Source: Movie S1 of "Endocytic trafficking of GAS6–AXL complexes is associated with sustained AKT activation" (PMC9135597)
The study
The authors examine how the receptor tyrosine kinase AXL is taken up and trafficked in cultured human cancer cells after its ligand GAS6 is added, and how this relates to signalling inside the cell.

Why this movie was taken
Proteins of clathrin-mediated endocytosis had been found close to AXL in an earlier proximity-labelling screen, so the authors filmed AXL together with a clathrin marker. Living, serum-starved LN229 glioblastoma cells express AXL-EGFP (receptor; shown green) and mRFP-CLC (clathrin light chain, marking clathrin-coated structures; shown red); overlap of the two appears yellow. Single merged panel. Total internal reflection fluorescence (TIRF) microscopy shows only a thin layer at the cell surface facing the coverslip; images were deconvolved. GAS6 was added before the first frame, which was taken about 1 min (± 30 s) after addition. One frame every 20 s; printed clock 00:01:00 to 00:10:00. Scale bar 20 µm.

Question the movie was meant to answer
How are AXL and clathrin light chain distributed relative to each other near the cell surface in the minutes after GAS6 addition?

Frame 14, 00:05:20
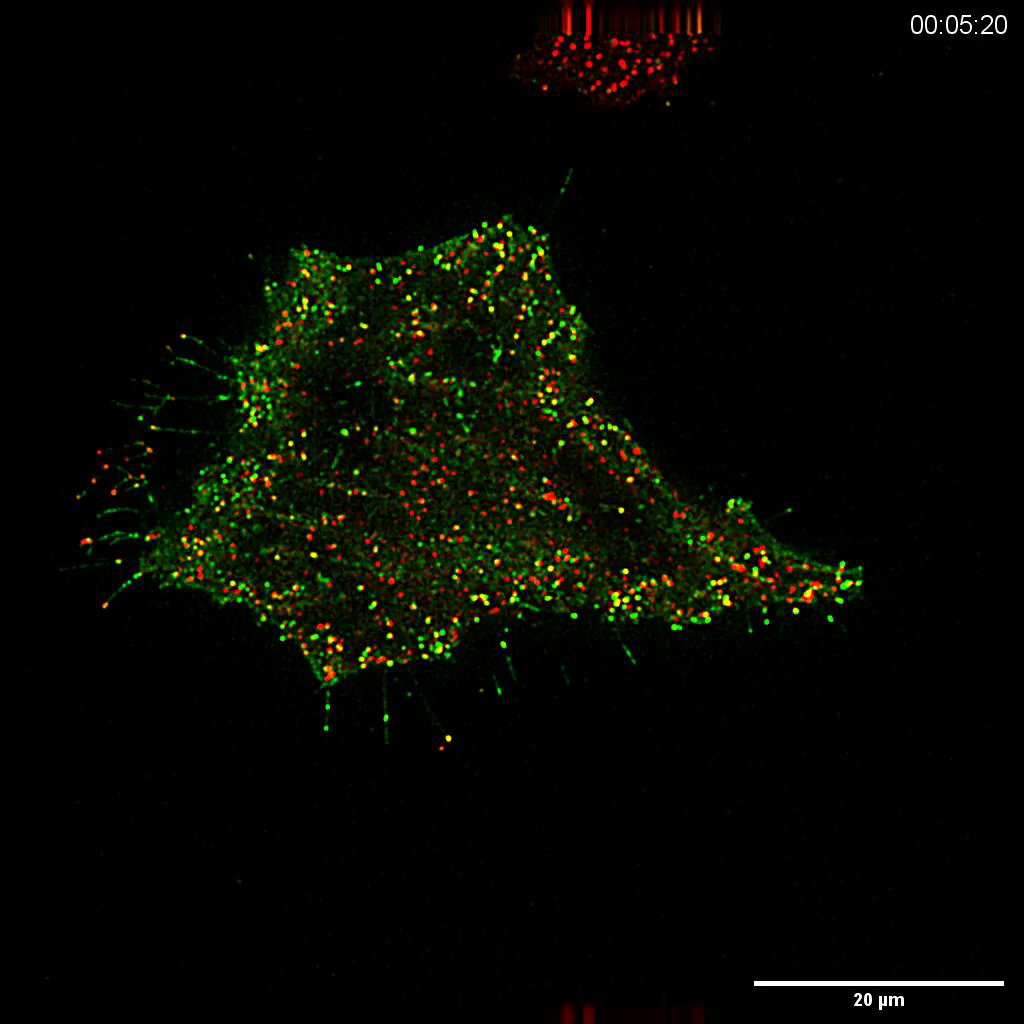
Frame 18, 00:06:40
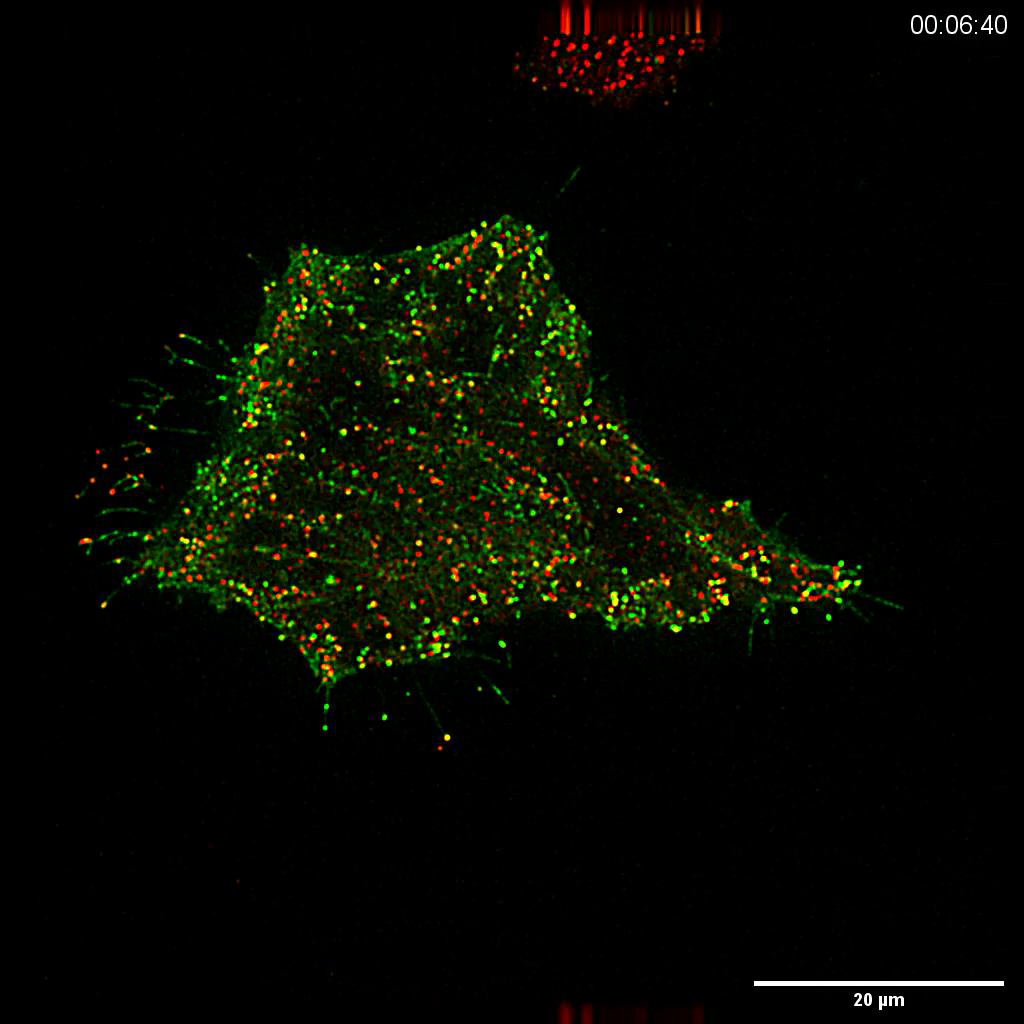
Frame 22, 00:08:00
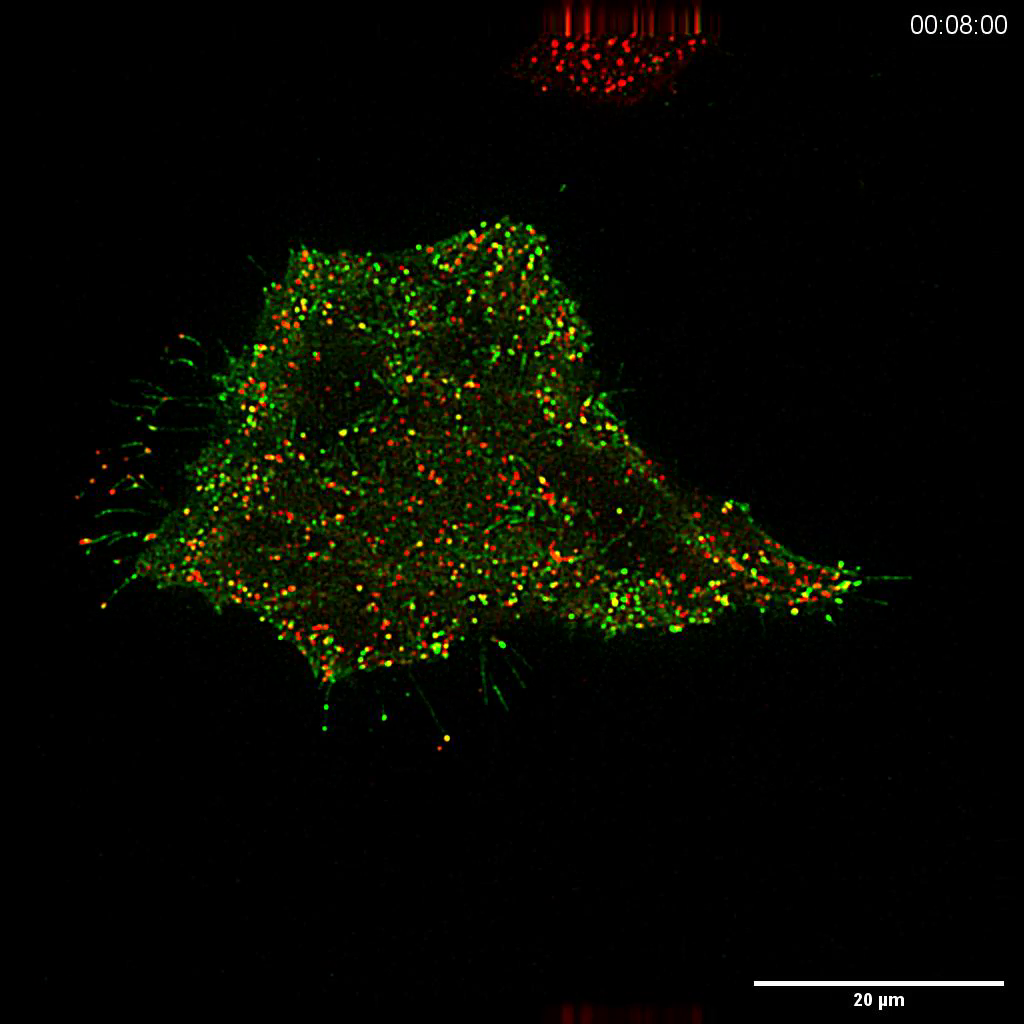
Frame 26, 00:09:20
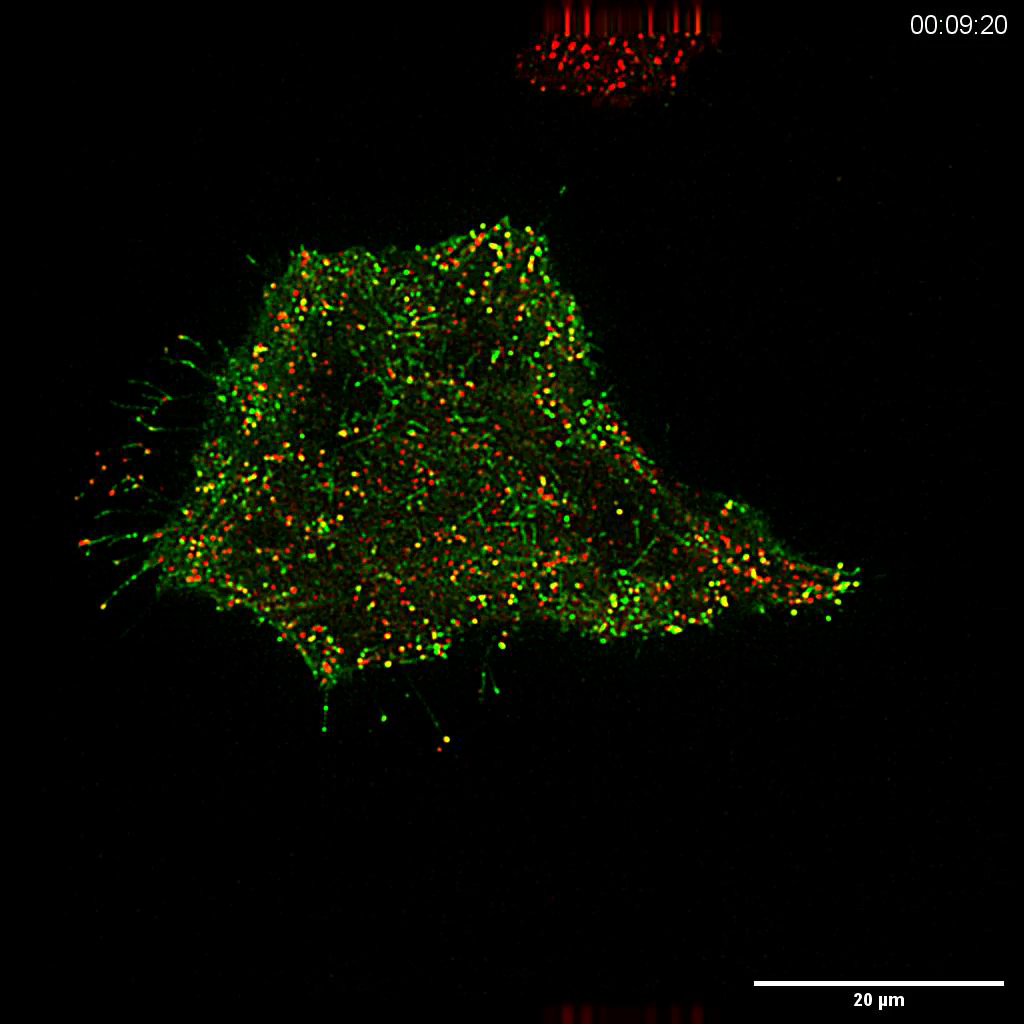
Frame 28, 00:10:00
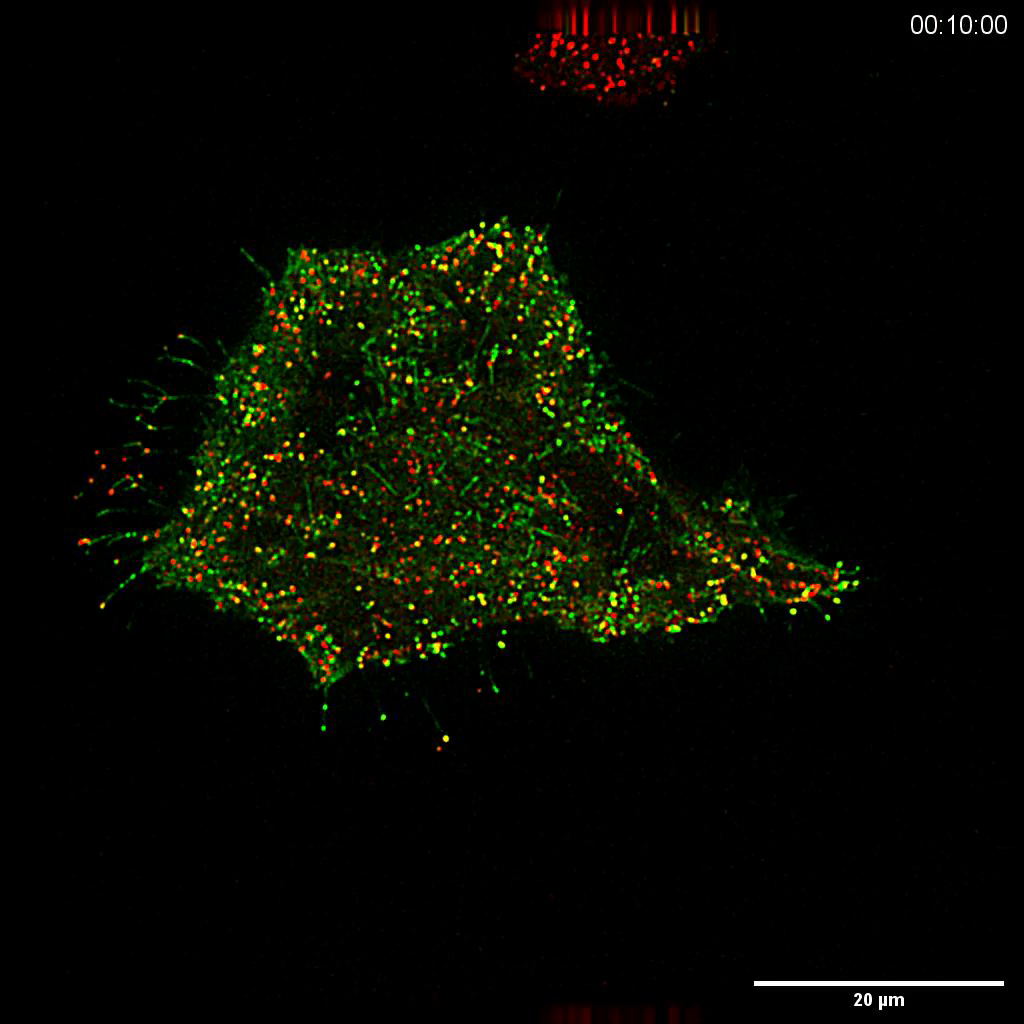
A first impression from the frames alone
AXL moves progressively into clathrin-poor tubules, starting about 4–5 min after GAS6. Seen: before 00:04:40 the interior AXL is mostly puncta and a few large bodies. Threads 2–3 µm long then appear around one irregular body, spread through the interior by 00:06:40, and are most abundant from 00:09:00 to 00:10:00. They carry little clathrin and point in many directions. Established: endosomes recycle receptors through tubules, and some clathrin-independent routes form tubular plasma-membrane invaginations. Inference: the delay fits AXL first filling endosomes and then entering recycling tubules beneath the membrane. The alternatives are a clathrin-independent entry route that switches on late, or membrane folds. The notes report no similar rise in the PICALM cell, so this may vary between cells.

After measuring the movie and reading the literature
AXL receptor appears in tubules after ligand addition
In one of two filmed cancer cells, thin, straight threads of the receptor AXL about 2 µm long appeared some four to five minutes after its ligand was added and became more common until filming ended, but what they are and whether the ligand caused them is untested.

Untested first: no unstimulated cell was filmed, no marker of recycling endosomes or microtubules was present, and nothing here tells an internal tubule from one open to the surface. The result is one of two cells.

When GAS6 binds AXL, the receptor is taken into the cell. This film was made to see whether it travels with clathrin. In its second half thin straight threads of AXL appear beneath the cell's lower surface. By eye none is clear until clock 04:40; the first lie beside one irregular AXL body, and by 09:00-10:00 they are widespread. A line filter set on visible threads finds 0.3 strong threads per frame early, 2.4 in the middle and 5.9 late, while cell area grows about 16%. The clathrin channel stays flat, and so does AXL in the other cell. Artificial threads are found equally well early and late in this cell, and at 0.38-0.66 against 0.60-0.70 in the other, so both absences are real for threads of this brightness. Looser filters did not show the rise cleanly.

Ten picked measurements give 1.5-2.4 µm length, resolution-limited width and background clathrin. About half of strong threads recur after 20 s, against 7-9% by chance. One pair shifted 1.5 µm.

What are they? Internal tubules near the membrane are my best guess, about 50%; recycling tubules about 30%. The paper supplies the context: AXL reaches vesicles and macropinosomes by 5 min, overlaps SNX1 and largely avoids LAMP1. But one prediction of the first reader's account failed. Threads are no nearer to AXL bodies than chance (4.43 against 4.27 µm, n=127; stricter definitions alike). Filling of endosomes followed by tubules drawn from them therefore rests on one visible example. Surface-connected clathrin-independent tubules (about 25%) and folds under the cell (about 15%) stay open. 'AXL moves progressively into' them is too strong, because the share of AXL in threads was not measured.

The paper does not mention the threads; Figs 3A and S6A show 1 and 5 min and mark spots. The nearest paper opened shows recycling tubules on macropinosomes without AXL (PMC8325962); RAB10 tubules look similar (PMC8203412). What is left as new is AXL in such threads, late, in one cell. It deserves a repeat in many cells with and without GAS6, with SNX1 and RAB10 markers and an acid-sensitive AXL tag.

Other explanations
1. Surface-connected clathrin-independent tubular invaginations, about 25%. For: CDC42 and GRAF1 support AXL uptake (Fig 5); CLC is not enriched; no clustering at bodies. Against: AXL vesicle signal peaks at 5 min (Figs 2 and 6) while threads still rise at 10 min; one pair shifted 1.5 µm. Test: acid strip or pH-sensitive tag.

2. Ventral membrane folds, ridges or filopodia under the cell, about 15%. For: AXL marks surface membrane and edge filopodia look similar; no clustering at bodies. Against: short free interior segments at many angles, none early.

3. Deeper illumination or a small height change exposing tubules already there, about 8%. For: mean AXL up about 30%. Against: CLC spots do not broaden; artificial threads are equally detectable early and late, though that does not test depth.

4. Deconvolution texture or chance chains of puncta, about 2%. Against: flat CLC channel and flat S2, recurrence well above chance.

Specific identity, overlapping the leading account and rival 1: RAB10-type premacropinosome tubules, about 10%. For: EHBP1/EHBP1L1 neighbours and AXL-driven macropinocytosis. Against: no marker, no body association.

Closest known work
Nearest opened: PMC8325962 (passages). Macropinosomes in RPE-1 cells form JIP4/Phafin2/retromer tubules carrying VAMP3. Same: tubules in the endocytic system of living cells. Differs: body origin shown there, not here; no AXL, no GAS6.

PMC8203412 (passages opened): RAB10 tubules from premacropinosomes in macrophages, moving along microtubules, without SNX1. Similar look; different trigger and cell; cargos left open.

PMC4214196 (passages opened): GRAF1 with EHD1 and MICAL-L1 on tubular recycling endosomes. No AXL.

PMC7948492 (passages opened): RAB10, EHBP1, MICAL-L1 in tubular recycling endosomes.

PMC7199855 (abstract only).

PMC9135597 (source, opened): AXL recycling through SNX1 endosomes, no tubules.

What is left as new: AXL itself in late-appearing thread-like structures, in one cell. No such report was found in checks, which cover open PMC titles and abstracts only.

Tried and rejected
Short-line filter: counts spot chains, rises in S2 too. Evenness 0.35 with deep erosion: noisy. Strict evenness, low contrast: 31 to 33, no rise; early horizontal streaks pass. Contrast cut set on visible threads: separates. Clathrin depletion: rejected, CLC is at background on picked threads. Threads radiating from AXL bodies as a general rule: rejected, no consistent excess. S2 absence as a blind detector: rejected by added artificial threads. Repeated frames and gross defocus: not found.

